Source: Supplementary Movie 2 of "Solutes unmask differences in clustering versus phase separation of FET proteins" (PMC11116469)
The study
The authors work in vitro with purified FET-family proteins (FUS, EWSR1, TAF15) made in Sf9 insect cells. They compare how the protein molecules behave in potassium glutamate and potassium chloride buffers, at protein concentrations below those at which the solution phase separates.

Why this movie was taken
It is a nanoparticle tracking analysis (NTA) recording of 0.5 µM FUS-SNAP (FUS with a SNAP tag) in glutamate buffer (100 mM KGlu in the NTA experiments, plus a little KCl carried over from the stock). There are no cells. A 488 nm laser beam passes through the sample chamber and a camera on a 20x microscope records light from suspended particles; the method uses scattered light and Brownian motion, so grey level is not a specific stain. The instrument has a syringe pump for injecting samples. Single greyscale panel, 640 by 480 pixels, 240 frames. The stated camera rate is 30 frames per second; the file's real timing is not confirmed. No scale bar or clock. Samples were recorded about 6 min after preparation and equilibration.

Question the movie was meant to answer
Are there detectable particles in this protein solution, and if so, how many are there and how do they move?

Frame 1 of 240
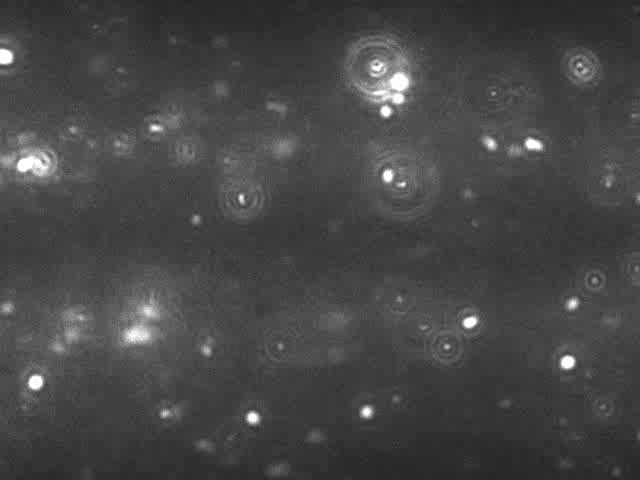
FUS-SNAP is already present as particles far larger than single molecules: several dozen separate scatterers are suspended in a solution kept below its phase-separation threshold. FUS carries a disordered, tyrosine-rich prion-like domain and arginine-rich RNA-binding regions. In earlier work, weak, reversible contacts between these residues drive condensation above a saturation concentration, and FET proteins also form clusters of mixed sizes below it. Salt anions tune this balance. Glutamate, the main small anion in many cells, is generally excluded from protein surfaces and tends to favour association more than chloride does.

Scattering falls steeply with size, so FUS monomers and small oligomers, a few nanometres across, should be invisible here. Each spot is therefore probably an assembly of many molecules, though dust or irreversible aggregates could look the same without a buffer control. Scattered intensity differs greatly between particles, which suggests a broad size range, but depth and beam position also contribute; rings and haloes mark defocus, not particle structure. Some particles lie in close groups or pairs, which could be contact or merely overlap in depth.

One frame cannot show movement. The coming frames will test whether these particles jitter independently, as freely diffusing assemblies should, and Brownian step size will then report hydrodynamic size.

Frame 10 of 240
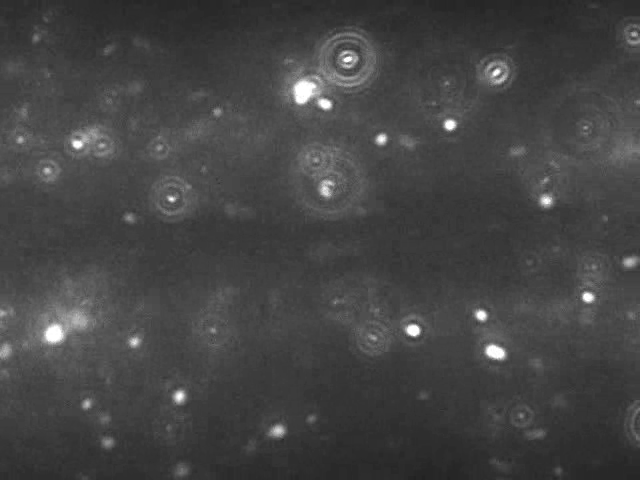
The FUS-SNAP particles are freely suspended and move as separate bodies, carried by a flow with Brownian motion on top. Nearly all shift the same way, toward the left edge, where some leave as new ones enter opposite. This shared drift is probably pump flow or convection and has to be subtracted before sizing. Individual particles depart from it in different directions: two bright neighbours right of centre move apart, and others rise or sink as they travel. This random part, driven by solvent collisions, is what reports hydrodynamic size.

The tight group near the top clarifies the earlier question about contact. Its brightest member slides past the large ringed particle, which drifts much less, and its smaller companions separate and overlap again. The bright and ringed particles were therefore not stably joined, and probably lie at different depths, where flow speed may differ. No lasting fusion or break-up is evident, and over roughly 0.3 s at the stated rate little would be expected.

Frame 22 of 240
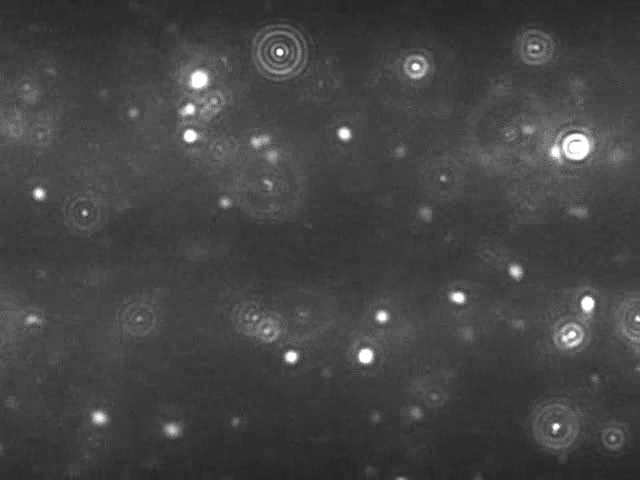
The flow is carrying the FUS-SNAP particles in layers moving at different speeds, so drift must be corrected locally rather than as one shared shift. The large ringed particle near the top and the wide-ringed one below it travel only about half to two-thirds as far left as most sharply focused particles. A small spot that overlapped the wide-ringed one has now slid well ahead of it, so the two were not joined. A velocity gradient with depth, slower toward a chamber wall, probably explains this.

The bright blob in the upper group has resolved into a strong scatterer and smaller neighbours that travel independently. Either projected overlap ended or a weak contact broke; the image cannot say which, and no particle clearly fuses.

A new, exceptionally strong scatterer has entered from the right with a dim companion that stays close but changes angle. It may be a larger assembly, an aggregate or a contaminant, but its brightness exaggerates any difference: scattering by small particles climbs roughly with the sixth power of diameter, beam position and focus add to it, and the image saturates. How much it jitters will be a better guide to its size.

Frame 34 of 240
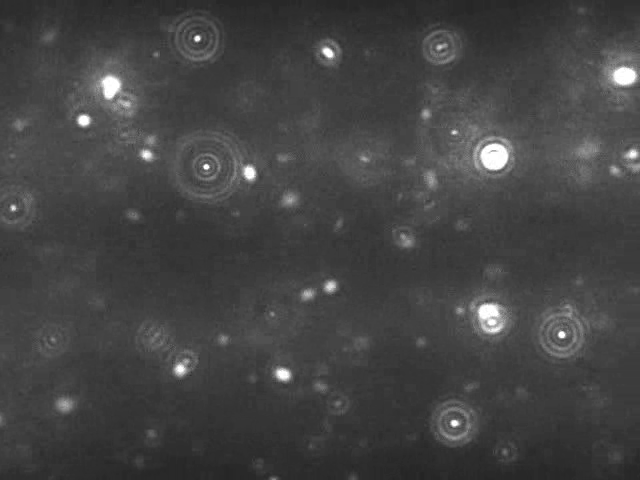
The FUS-SNAP particles keep meeting in projection, but no encounter clearly ends in fusion. The exceptionally strong scatterer and its dim companion are not stably joined: the companion pulls steadily ahead and below until a wide gap separates them. Elsewhere a sharply focused particle catches up with a ringed neighbour at lower right and overlaps it. Their different focus suggests they lie at different depths, although brief contact cannot be excluded. In the upper-left group a smaller particle again overlaps the brightest member, while another stays separate.

Depth-layered flow, proposed earlier, explains only part of the motion, because two sharply focused particles near the centre travel very different distances and their gap closes to about a third. Independent diffusion probably adds substantially, as expected of submicrometre bodies, but brief tracks mix it with residual flow. Another very strong scatterer enters from the right, so the first was not a single stray object, whatever such scatterers are.

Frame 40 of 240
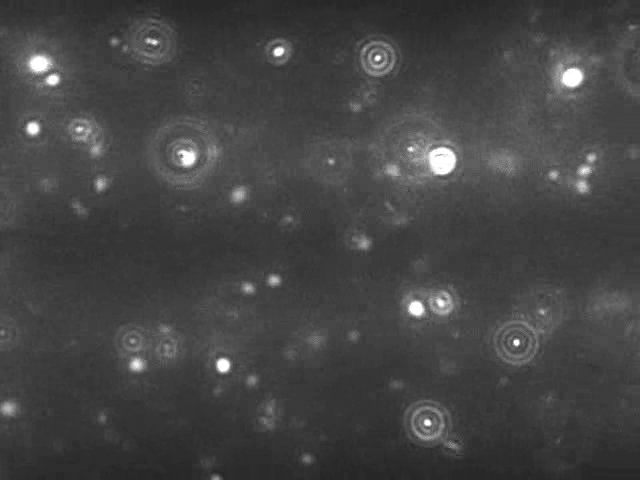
Several close encounters between FUS-SNAP particles come apart over this interval, which favours projection or brief contact over coalescence. The sharply focused particle that had overlapped a ringed neighbour at lower right passes it, and the two emerge side by side at much their former brightness. The same happens at lower left, and the upper-left bright scatterer separates from its smaller companion. Liquid droplets in real contact might be expected to merge, so these pairs probably sat at different depths, although non-sticky or gel-like surfaces could also explain this.

New overlaps replace them: a fast particle now lies across the centre of the slower wide-ringed one, and a late arrival catches up with two others at right, forming a loose trio whose arrangement keeps changing. That trio is not a rigid aggregate. The central pair whose gap had narrowed now travels together, still resolved. Doubled centres that come and go between frames are probably motion or frame blending, not fission.

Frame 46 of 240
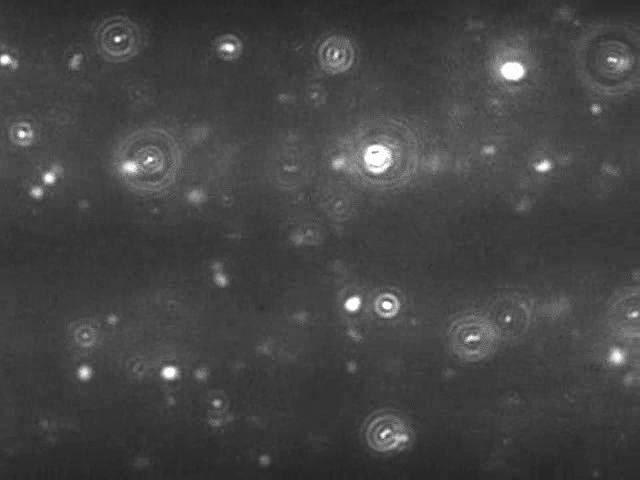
The FUS-SNAP particles are still exchanging neighbours without a proven fusion, but two encounters now deserve following. The loose trio at right has come apart: its lowest member falls away and dims, while the upper two converge within a few frames into one bright spot that stays unresolved. This could be adhesion, coalescence or alignment in depth. Only lasting co-movement would favour contact, and brightness alone cannot decide it because focus changes too. The central pair also closes its gap to near touching and swings from side by side to almost stacked, so it is not a rigid dimer; diffusion probably drives the reorientation.

Overlaps that have had time to resolve still resolve as passing. The fast particle crosses the slow wide-ringed one and emerges ahead of it, and the lower-right pair moves further apart. The exceptionally strong scatterer now covers another slower, wide-ringed particle, which fits layered flow better than capture.

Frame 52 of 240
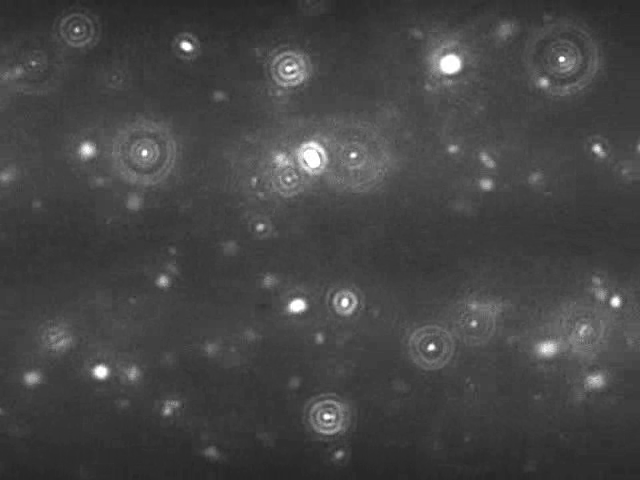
The FUS-SNAP particles continue to pass one another as separate bodies, and the strongest candidate for fusion has now failed. The two members of the right-hand trio that had merged into one spot stretch apart and resolve again, one above the other, with the gap widening. They had therefore aligned in depth or touched only briefly. The exceptionally strong scatterer also leaves the wide-ringed particle behind, and a small companion drops clear of the bright ringed particle at the bottom. The central close pair stays together, its upper member dimmer, so contact there remains unproven.

The earlier link between wide rings and slow flow needs loosening: the wide-ringed particle at left almost stalls, drifting slightly back against the flow before settling, while the one at upper right keeps nearly normal speed. Defocus can occur on either side of the focal plane, so ring width alone does not identify a flow layer. The backward steps probably reflect Brownian motion in a slow layer.

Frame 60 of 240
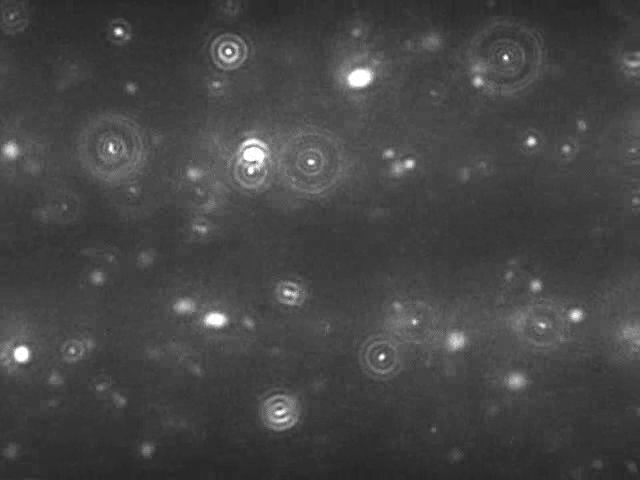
The FUS-SNAP particles remain mobile and mostly independent, and the clearest new encounter involves the exceptionally strong scatterer that entered early on and has now crossed to left of centre. It catches up with a small ringed neighbour, swings from beside it to directly above, and for the last few frames the two keep pace as their images increasingly overlap. Shared motion so briefly, with the angle changing, could be weak contact or two similar flow layers. Both centres are still resolved, so fusion is not shown.

Other meetings fail to hold. A dimmer particle just ahead of a bright one near the centre sinks until it lies close beside it, then pulls ahead again and the gap reopens. A bright blob at lower right leaves its wide-ringed neighbour well behind. Meanwhile three small scatterers right of centre draw together, two nearly touching, and deserve following.

The wide-ringed particle at left, which had stalled, now drifts steadily with the flow at roughly half the speed of the faster particles. Its stall was therefore temporary, not lasting attachment, which fits a Brownian excursion in a slow layer.

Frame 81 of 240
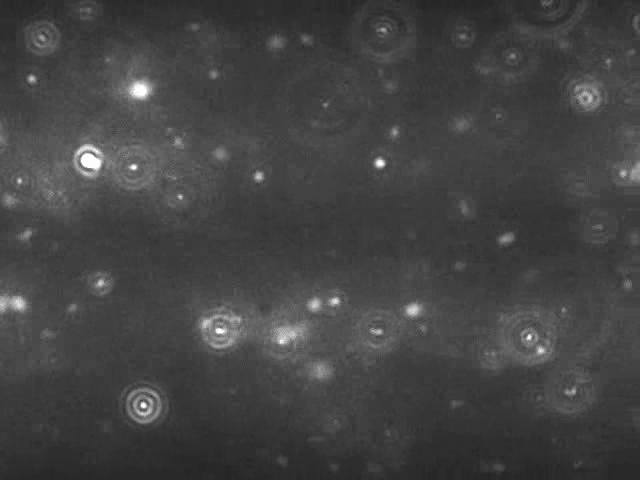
The FUS-SNAP assemblies keep meeting and parting, and another possible contact has failed. The ringed neighbour of the exceptionally strong scatterer swings from below it to its right, nearly vanishes in its glare on the way, then pulls clear by the end. Their close pace at the last note was therefore not durable adhesion; similar flow layers plus Brownian motion explain it better. The three small scatterers to their right also disperse: two overlap once more, then resolve with a widening gap.

One bright pair at lower left is more persistent. It closes into a single spot for several frames, stretches out again and remains adjacent at the left edge. Since the two resolve, coalescence is not shown, but weak contact or a shared flow layer both remain possible. Below centre, a sharp ringed particle overlaps a fainter ringed one through more than half of the interval, with both centres mostly resolved.

The strong upper scatterer travels nearly twice as far as the wide-ringed particle to its right, so the speed gradient persists. The exceptionally strong scatterer has now been in view long enough to judge its up-and-down jitter, which is roughly a third to three-quarters of the typical particle's, depending on how its saturated image is centred. It is therefore probably at most a few times wider than the others, not a vastly larger body.

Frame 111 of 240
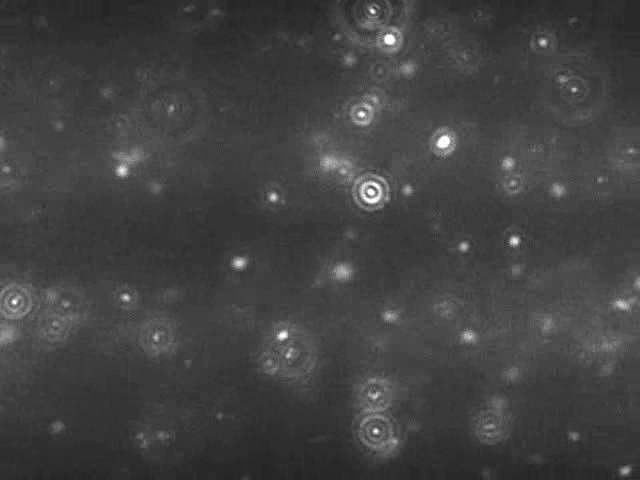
The flow has replaced much of the sampled FUS-SNAP population, yet it still holds several dozen particles of very unequal scattering strength. The solution therefore carries scatterers throughout, not just a few rare bodies. Both dominant scatterers of the upper left have left, while comparably strong ones have entered opposite.

Below centre, a sharp particle, a wide-ringed one and a fainter ringed neighbour travel together throughout, about a third of the field's width. The sharp member swings from below the wide-ringed one, through overlap, to above it. That rules out a rigid aggregate and coalescence; weak contact or a shared flow layer remains possible.

Two encounters are new. At right, an incoming strong scatterer is accompanied by a dim, blurred spot that appears on several sides of it, then fades above it and leaves a single bright image. Drift out of focus is likelier than fusion, but the strong one should be followed. Near the bottom, a second ringed particle comes into view well below one already there, and the two then draw closer. It appeared at a distance, so it arrived from another depth and was not split off.

The top ringed particle is again slower than its bright neighbour, which steadily gains on it.

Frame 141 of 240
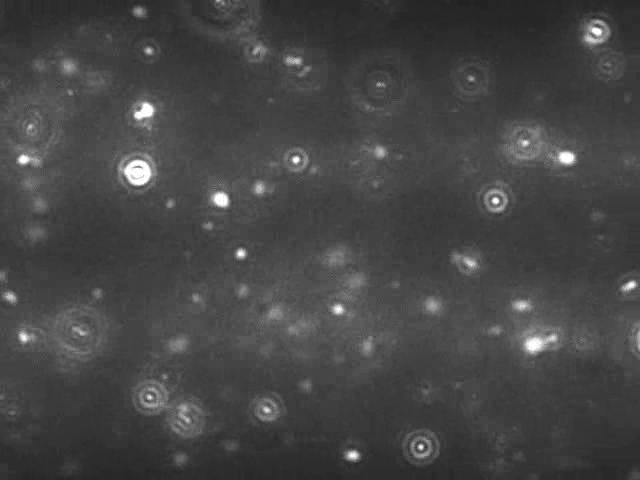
The FUS-SNAP assemblies are still being sorted by a sheared flow, and earlier pairings now come apart. The bright neighbour of the slow ringed particle at the top overlaps it, overtakes it and pulls well ahead. Below centre, the long-lived trio breaks up: its two smaller members run ahead of the wide-ringed one, then spread apart. Their co-travel was probably a temporary match in flow layer, although release from a weak contact would look similar.

The strong scatterer that had become a single bright image also sheds a neighbour. A faint, blurred spot emerges beneath it, swings behind it and drops back while fading. That spot, perhaps the earlier companion, lay at another depth, so the fusion candidate is not supported.

The two ringed particles near the bottom stay resolved throughout. Their gap widens, then narrows, which argues against a rigid dimer and fits diffusion within similar layers.

A new candidate ends the interval. The same strong scatterer catches its ringed neighbour at upper left, and they now form one lobed bright image. Contact and depth overlap remain equally possible.

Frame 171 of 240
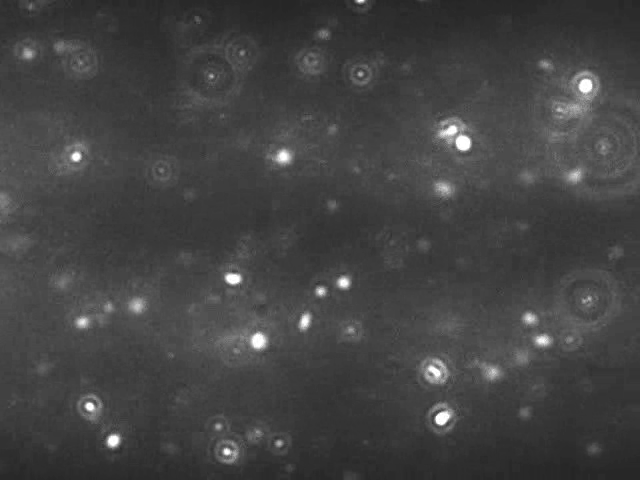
The FUS-SNAP assemblies keep passing through shared flow layers, and the lobed bright pair at upper left proves to be two separate bodies. It resolves into two distinct scatterers within a few frames, closes again into one elongated image whose long axis turns from slanted to upright, then resolves a second time as it is carried out at the left edge. Coalescence and a rigid dimer are therefore excluded. The two stay close throughout, so a weak, rolling contact remains possible, although neighbouring flow layers would look the same. The two bottom ringed particles swing from side by side to stacked and overlap heavily as they leave, again not a rigid dimer.

Other encounters differ. The strong scatterer at lower right sheds its small companion. Near the top, a ringed particle rapidly gains on the slow wide-ringed one, then holds roughly its pace beside it, probably having wandered into the slower layer, although weak attachment is possible. At upper right, two strong scatterers converge to near touching and need following.

A very wide-ringed particle enters nearby, drifting slowly; its rings probably reflect distance from focus more than size. Fresh bright arrivals again show that strong scatterers are recurrent in the sample.

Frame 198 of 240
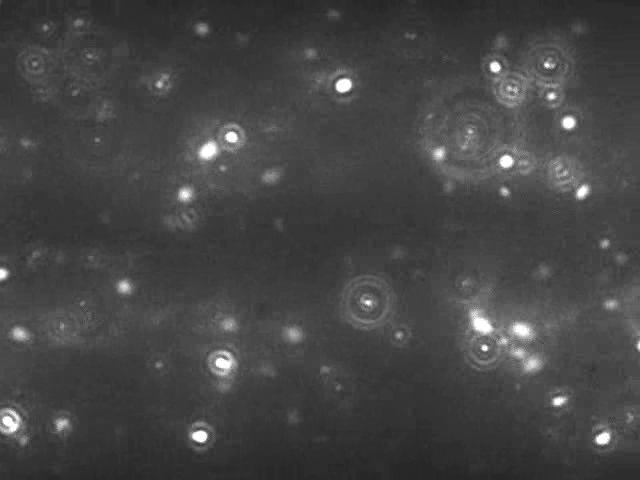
The FUS-SNAP assemblies stay mobile and discrete, and the near-touching strong pair at upper right is the best test of contact so far. The two travel together across more than a third of the field, yet remain two scatterers while the brighter swings from lower right to lower left of its ringed partner and the gap finally widens slightly. Coalescence and rigid bonding are therefore ruled out; a weak, rolling contact or a shared flow layer remains possible.

Other contacts are shorter. Two small scatterers at lower right nearly touch, then part steadily, and a tight central pair separates quickly. A newly arrived bright particle overlaps a ringed one at right and emerges above it.

Shear persists: the widest-ringed particle covers about half the distance of a bright neighbour and is crossed by a faster one. The lower wide-ringed particle moves considerably faster, confirming that ring width does not set speed.

Arrivals now crowd two regions at right, so reliable counts need averaging over many frames.

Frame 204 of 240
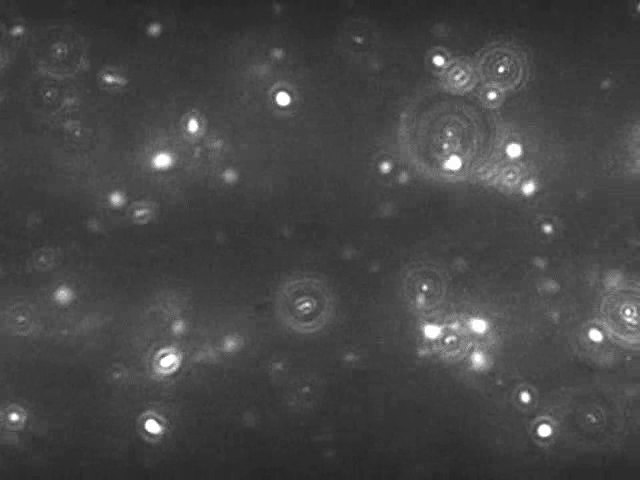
The near-touching strong pair, the best contact test so far, now separates: the brighter FUS-SNAP scatterer drops away from its ringed partner and their gap nearly doubles. Any bond between them was therefore weak and reversible, or they only shared a flow layer while diffusion changed their angle.

The crowded group at lower right also loosens. A small companion leaves one bright member within a frame or so and drifts up beside a fainter ringed particle, while the central ringed member lags and the bright ones spread around it. A gel-like aggregate would be expected to hold its geometry, so this group is probably mostly projected overlap.

A new candidate forms on the widest-ringed particle's lower edge, where a strong scatterer and the small one beneath it close into one lobed image. It is too recent to call fusion.

Shear remains strong: the lower wide-ringed particle travels nearly three times as far as the widest-ringed one, too large a difference to read simply as particle size.

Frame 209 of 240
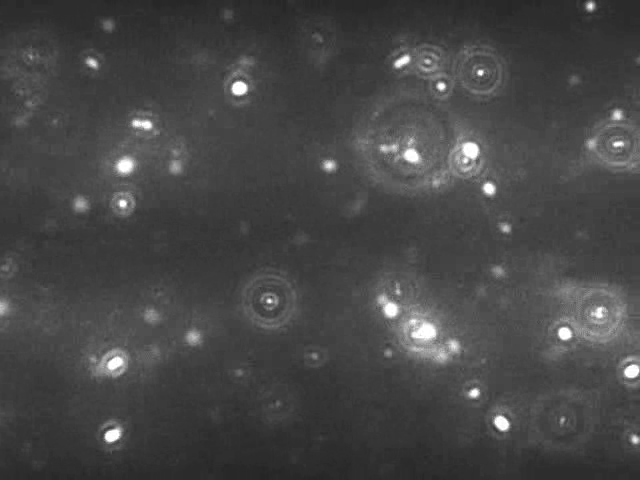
The FUS-SNAP assemblies still exchange neighbours without fusing, and the latest candidate has failed. The strong scatterer and small particle that formed a lobed image on the widest-ringed particle resolve within a few frames. The smaller one moves from beneath to the left and pulls ahead, so this was overlap or a brief, reversible contact.

Two new overlaps replace it. In the lower-right group, a bright member overtakes the slower ringed one and their images run together, while another bright member moves up and away. Just right of the widest-ringed particle, a strong scatterer and its ringed neighbour close until they overlap. Both are too recent to call contact. The small upper-left particle that ends doubled was single two frames earlier, probably reflecting frame blending rather than fission.

The widest-ringed particle now travels nearly as far as many bright ones, so its earlier slowness was not a fixed property. Speed ratios over a few frames mix layered flow with Brownian steps, and sizing needs longer tracks.

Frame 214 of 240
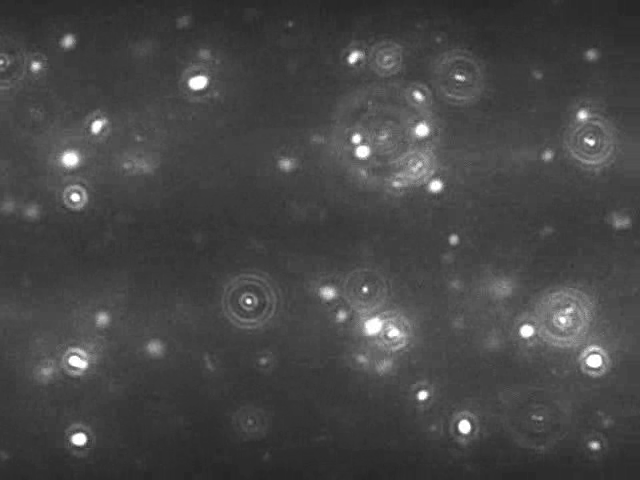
The FUS-SNAP assemblies again part after overlapping, and both candidates from the last note fail. In the lower-right group the bright member emerges ahead of the slower ringed one, still a separate scatterer. Beside the widest-ringed particle, the strong scatterer rises away from its ringed neighbour until the gap roughly triples. Neither encounter shows coalescence or lasting adhesion.

The strong–small pair over the widest-ringed particle should be reopened: it comes back together, briefly forms one lobed image, then resolves with the small member above. Repeated approach with changing angle fits diffusion within neighbouring flow layers, though a weak, rolling contact remains possible.

The lower wide-ringed particle, fast earlier, now covers well under half the distance of the quickest scatterers. That reversal again suggests Brownian steps or movement between layers, rather than a fixed size-dependent speed. The doubled upper-left particle becomes single on the next frame, supporting frame blending. By contrast, the two centres within the right-hand ringed image persist while changing angle, so they may be two overlapping particles.

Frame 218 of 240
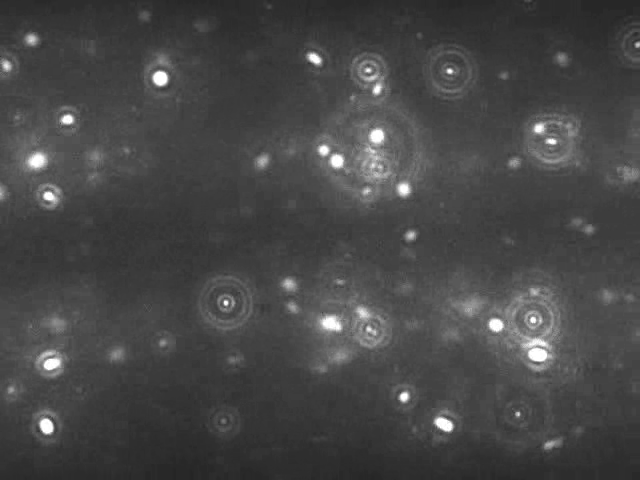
The FUS-SNAP assemblies continue to slide past one another as separate bodies, and two hidden overlaps now resolve. Within the right-hand ringed image, the second centre climbs away until the gap more than doubles, confirming the earlier suspicion of two particles. In the lower central group, the ringed particle's bright core parts into a sharp centre and a companion, which moves up and left. Emergence from depth overlap is likelier than fission, though release of a weak contact would look similar.

New encounters replace these. A very strong scatterer runs in beneath the right-hand ringed particle, covering nearly twice its distance, and ends almost touching it. Farther up, a small scatterer moves inside another ringed image, and another closes on the ringed particle above the widest-ringed one. All are too recent to call contact.

The strong–small pair stays resolved while rotating further, again unlike a rigid dimer. One ringed particle near the top moves only about a quarter as far as its bright neighbour, so shear and Brownian steps still mix.

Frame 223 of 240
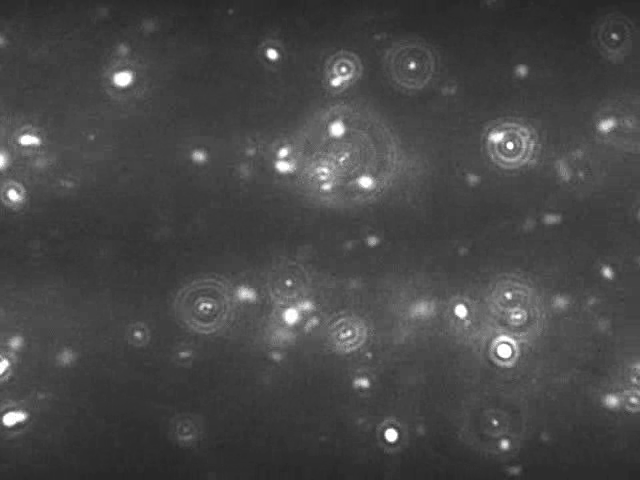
The FUS-SNAP assemblies keep crossing one another in the sheared flow, and the release seen in the lower central group now holds. The companion that emerged from the ringed particle's core runs ahead, their gap more than doubling, and ends beside the bright member. A similar overlap clears inside the widest-ringed image: a smaller ringed particle, confused with its centre before, travels nearly twice as far and emerges ahead of it.

The very strong scatterer passes beneath the right-hand ringed particle, moving from below it to its lower left at about twice its speed. Capture would have matched their speeds, so sticking is unlikely. The strong–small pair merges into one lobed image, then resolves almost stacked, again reversible.

Two candidates remain. The small scatterer inside the upper-right ringed image keeps pace with it at a nearly fixed angle, which fits weak contact or a shared layer. Another sweeps beneath the ringed particle above the widest-ringed one, now overlapping it.

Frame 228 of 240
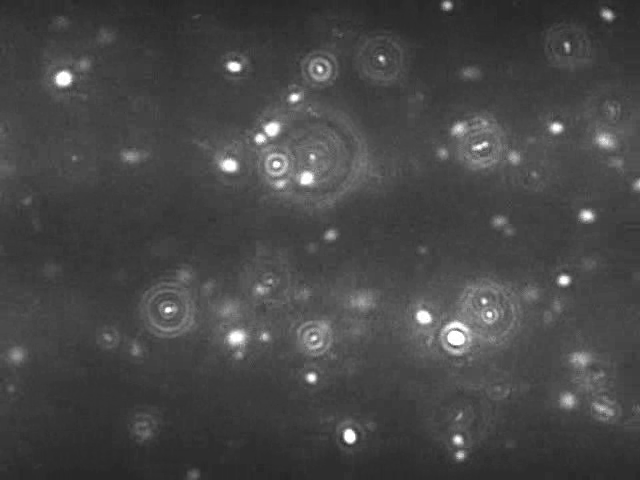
The FUS-SNAP assemblies again behave as separate diffusing bodies, and the long-followed strong–small pair finally breaks apart. The strong member runs ahead in the flow while the small one lags and rises, so their gap nearly triples and the small one ends beside a different strong scatterer. Their repeated meetings were therefore a temporary association or a matched flow layer, not a durable bond.

Both candidates from the last note also fail. The small scatterer inside the upper-right ringed image jumps out to its rim within a frame, and the one beneath the ringed particle above the widest-ringed one pulls well ahead. The very strong scatterer keeps outrunning its ringed neighbour, which confirms that it was not captured.

New encounters replace these. A small scatterer stays close beneath the ringed particle that emerged from the widest-ringed image, though its angle wavers, and two small particles converge near the bottom right. Such constant exchange probably reflects crowding in projection, with any real contacts weak and reversible.

